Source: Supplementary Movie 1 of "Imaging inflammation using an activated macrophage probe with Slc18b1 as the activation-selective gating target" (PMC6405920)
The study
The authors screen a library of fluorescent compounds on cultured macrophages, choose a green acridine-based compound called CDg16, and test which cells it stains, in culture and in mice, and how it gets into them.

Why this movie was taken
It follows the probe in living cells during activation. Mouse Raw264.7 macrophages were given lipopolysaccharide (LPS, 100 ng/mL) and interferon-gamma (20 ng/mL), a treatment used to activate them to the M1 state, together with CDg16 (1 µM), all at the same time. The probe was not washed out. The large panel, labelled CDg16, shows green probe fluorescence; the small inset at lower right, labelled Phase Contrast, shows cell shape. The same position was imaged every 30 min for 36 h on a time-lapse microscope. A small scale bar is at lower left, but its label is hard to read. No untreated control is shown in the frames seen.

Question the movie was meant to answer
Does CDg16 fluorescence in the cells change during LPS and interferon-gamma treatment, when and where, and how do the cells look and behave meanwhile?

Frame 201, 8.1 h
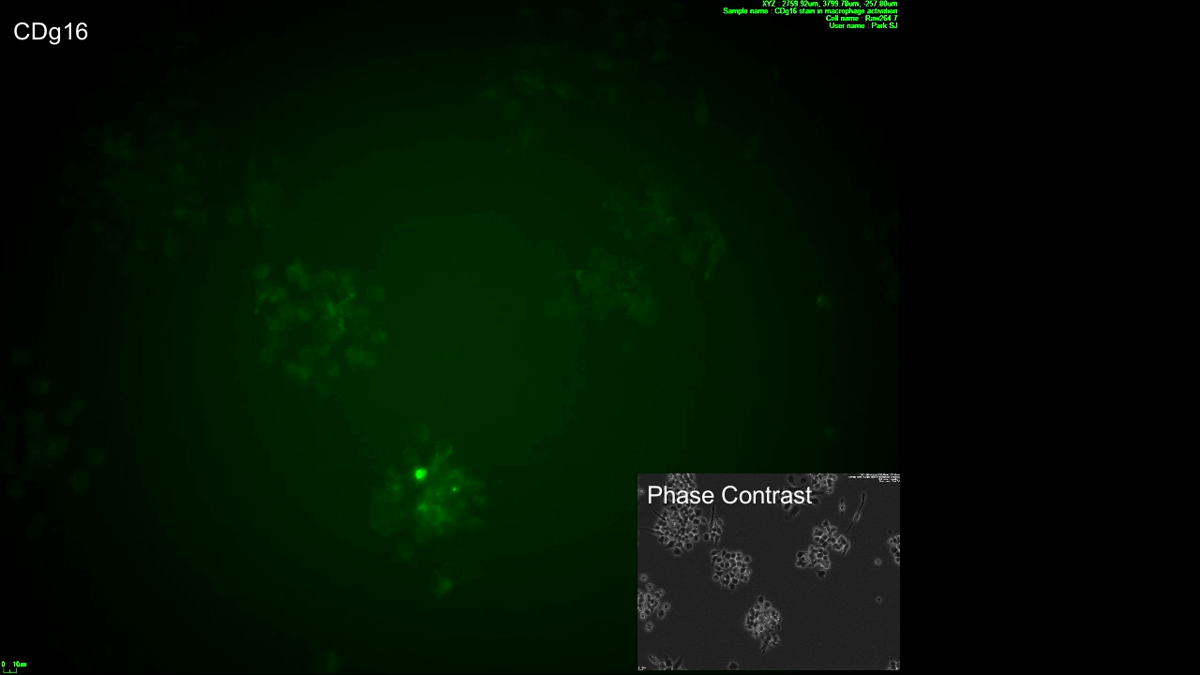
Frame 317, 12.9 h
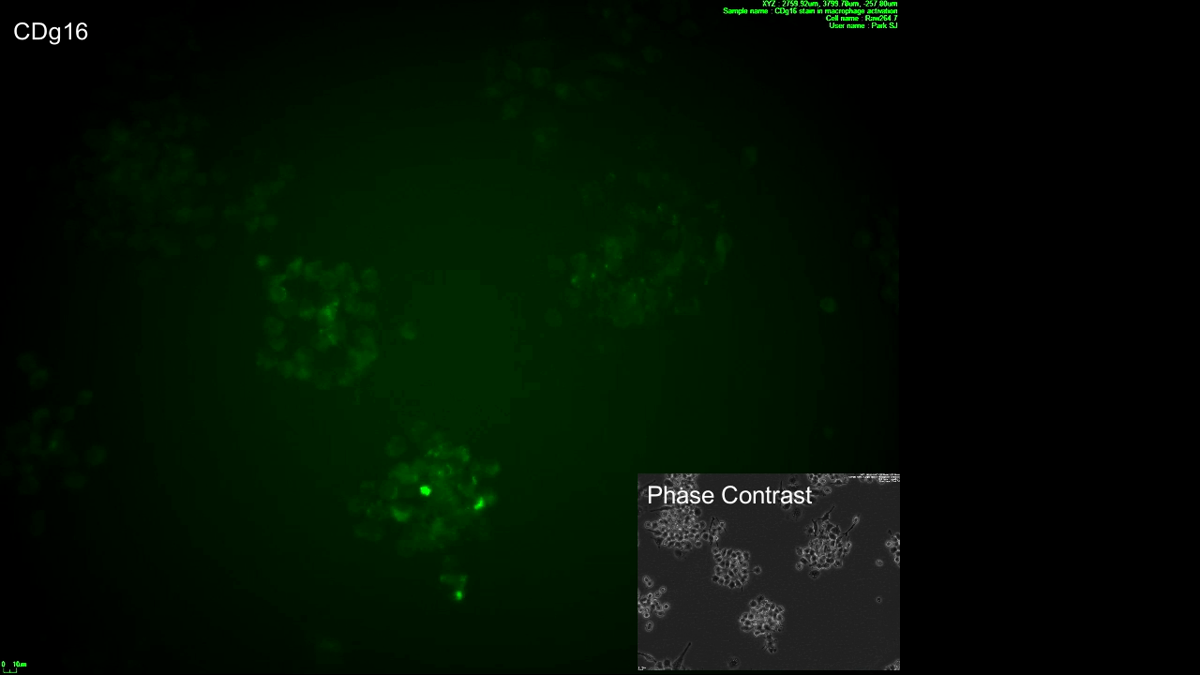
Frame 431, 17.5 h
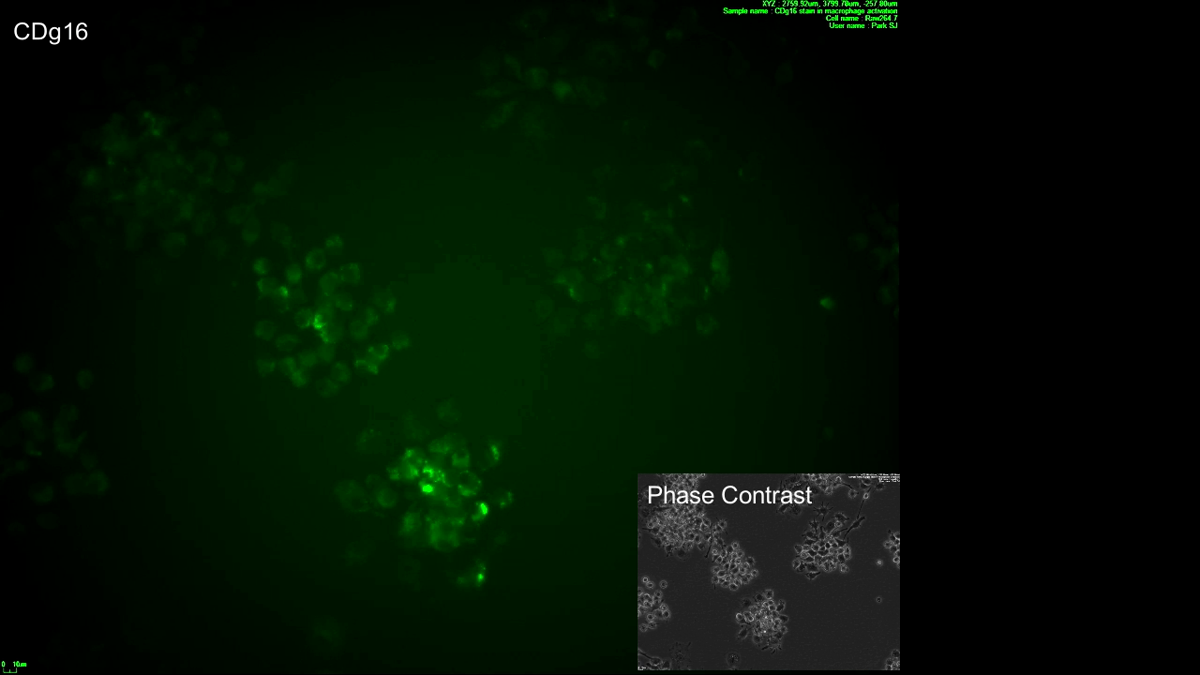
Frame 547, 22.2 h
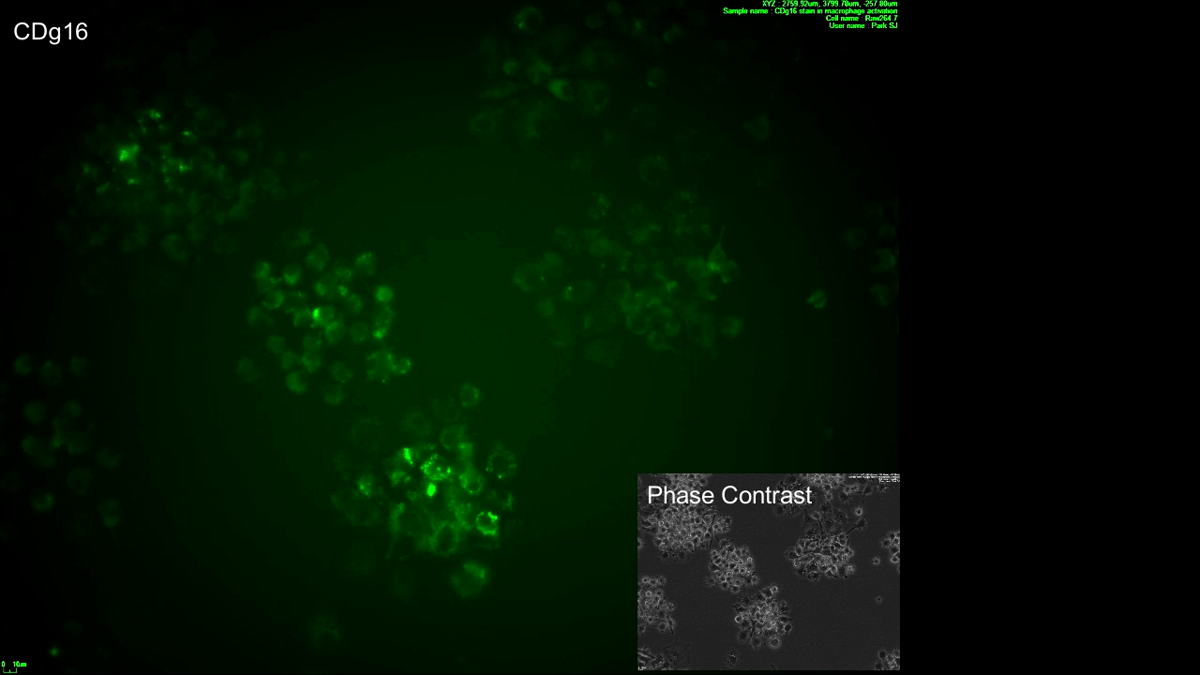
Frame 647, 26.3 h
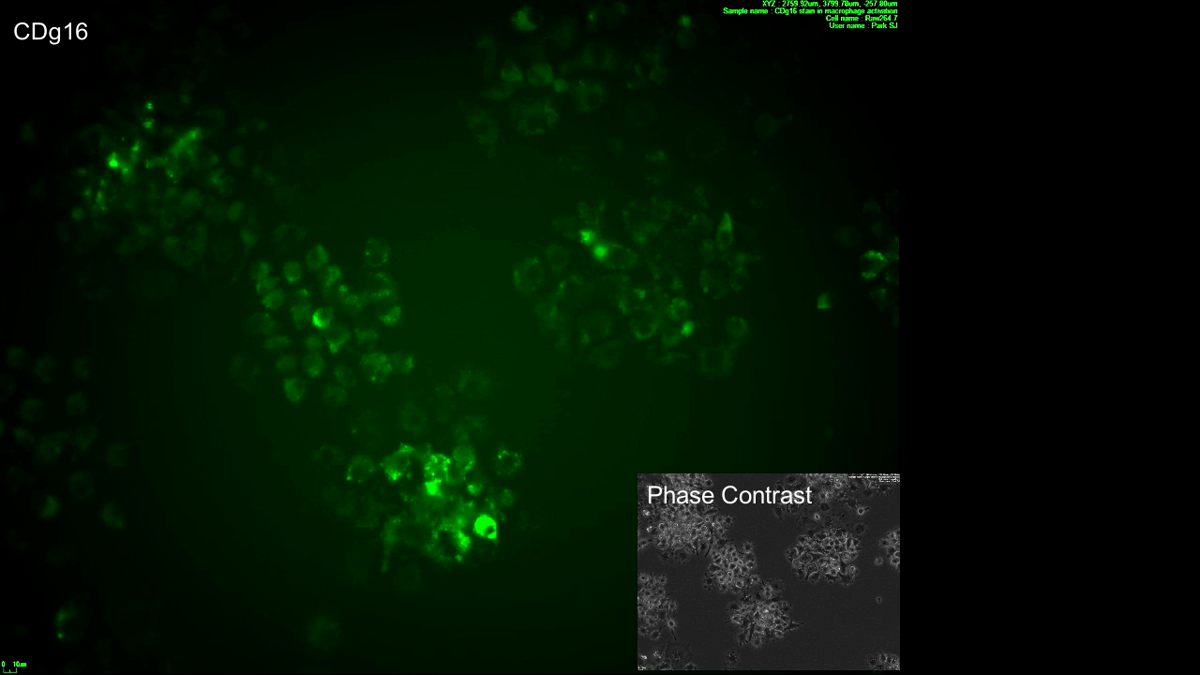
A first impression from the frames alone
Uptake has a lag and then a second, faster phase, which simple passive loading does not predict. Seen: cell signal rises quickly to about 2 h, then slowly, and pauses near 7-8 h. It restarts after about 10.5 h and grows nearly fivefold from 12.9 to 36 h, with the medium almost level and cell area up only about 1.7-fold. The last two hours or so add only about 4%. Established: with a constant outside concentration, passive entry into a fixed store slows steadily as it nears equilibrium. Inference: the late phase needs growing capacity or entry rate, such as more transporter, more or more acidic endo-lysosomes, or dye that brightens once concentrated. The many-hour lag fits newly made protein. This weakens the 'slow loading' alternative without a control. Part of the pause may be optical, because the medium dimmed too, and saturation hides some late signal.

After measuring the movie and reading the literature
Late dye rise real, early pause mostly optical
Activated macrophages in this one movie keep gaining green dye to the end, but the apparent pause at 7-10 h matches a dimming of the whole picture, and the later speeding-up is carried by a bright minority in some islands rather than by typical cell area.

The question is whether macrophages given LPS, interferon-gamma and CDg16 together take up dye in two phases with a lag between, and whether passive loading is thereby ruled out. The tests that would decide the cause (an unstimulated time-lapse, delayed probe, cycloheximide, knockout time-lapse) do not exist for this movie, so only the shape of the curve can be judged.

The late rise is real. Summed cell signal grows 5.7-fold from about 13 h to the end. Masked area grows about 1.7-fold and signal per area 3.5-fold, or 3.1-fold relative to the medium. All five islands end brighter, with no overall plateau.

The pause is mostly not biology. The medium falls to 0.77 of its level between about 6 and 10 h and the cells to 0.78; the medium change is almost multiplicative. Four of five islands clearly dip, the right one barely. A lamp or exposure drift fits, but no fixed fluorescent object was found to confirm it, and a fall in free dye is possible. After division by the medium, a 10% dip and about four flat hours remain. The first fast rise is compromised too, because the medium brightens over the same two hours.

The faster second phase must be narrowed. Mean signal per area speeds up in three of five islands and slows in one. Pooled, it speeds up 1.58-fold, but only 1.12-fold if bright pixels are capped, and not at all by the 75th percentile (0.95) or median (0.83). Pixels above 60 supply 55% of the late gain. So a bright minority carries the acceleration; whether these are strongly activated, rounded or dying cells was not tested.

The best explanation is capacity that grows with activation, unevenly. The paper supplies endpoint controls: resting cells nearly dark and M1 cells green after one hour of probe, Slc18b1 message about fourfold higher in M1, lower staining on knockout. One-hour staining argues against day-long filling of a fixed store, but that is inference, and the non-accelerating typical pixels count against the reader's argument. Larger lysosomes after LPS (PMC6913987) and late bright cells probably contribute.

The paper already reports vesicles from 8 h and the transporter explanation, without a curve. One discrepancy: by eye, Fig 1d's 8 h and 12 h panels match the movie near 12 and 18 h, while 36 h matches the end, and there are 108 time points where 30-min sampling would give about 73. Timings here may be off by up to 1.5-fold. What remains new is small.

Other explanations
1. The pause is a biological lag for new protein. For: 10% dip and about 4 flat hours survive normalisation; the right island rises after without a clear raw dip (0.97). Against: matching fall in medium and pooled cells. 15-20%.
2. Slow loading of a fixed store. For: pooled median and 75th percentile rise no faster late (0.83x, 0.95x), mid and left islands fall short of the early line. Against: no overall plateau, and 1-h staining of M1 cells. About 15% as main cause.
3. Larger or more endo-lysosomes rather than more transporter. For: LPS enlarges their volume and capacity in RAW cells. Against: within 2 h, and CDg16-bright vesicles are not the low-pH ones. 40% as contributor.
4. More cells, spreading, piling. Seen: area up 1.7-fold; it inflates the sum (3.0x speeding) over the mean (1.58x). Mean per area still rises 3.5-fold, so not the whole cause.
5. Late bright, round or dying cells. For: pixels above 60 give 55% of the late gain; capping them cuts pooled acceleration from 1.58x to 1.12x; round bright bodies in the right island. Whether they are dying was not tested. Likely a substantial contributor to the acceleration.
6. Brightening on concentration: untestable here; the authors report pH-independent staining.

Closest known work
Nearest: PMC6405920 (source, opened). Same movie, delayed staining, transporter induction, knockout. Left over as new: only the measured curve, i.e. common-mode pause and acceleration confined to a bright minority.
PMC6913987 (passages opened): LPS expands endo-lysosome volume and holding capacity through translation within 2 h; same idea of growing capacity, different cargo, faster.
PMC9550770 (passages opened): CDr17, M1-selective through GLUT1; same gating principle, no long time course in the passages read.
PMC4359223 (abstract only): weak-base drugs raise lysosome number; cancer cells, no LPS.
Searches in checks returned no CDg16 uptake curve.

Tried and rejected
Universal acceleration: rejected by a check (3 of 5 islands by mean, 1 of 5 by 75th percentile). A bright body in the low island as brightness standard: tracking jumped and its trace did not follow the medium (r=-0.25), so it does not support the common-mode reading. A speck near (825,303): wanders and gains signal, not a fixed standard. So no fixed fluorescent reference confirms the illumination drift. Single-cell traces: too broken in piled islands. Pixel match of Fig 1d: figure files not in the sandbox, so by eye only.

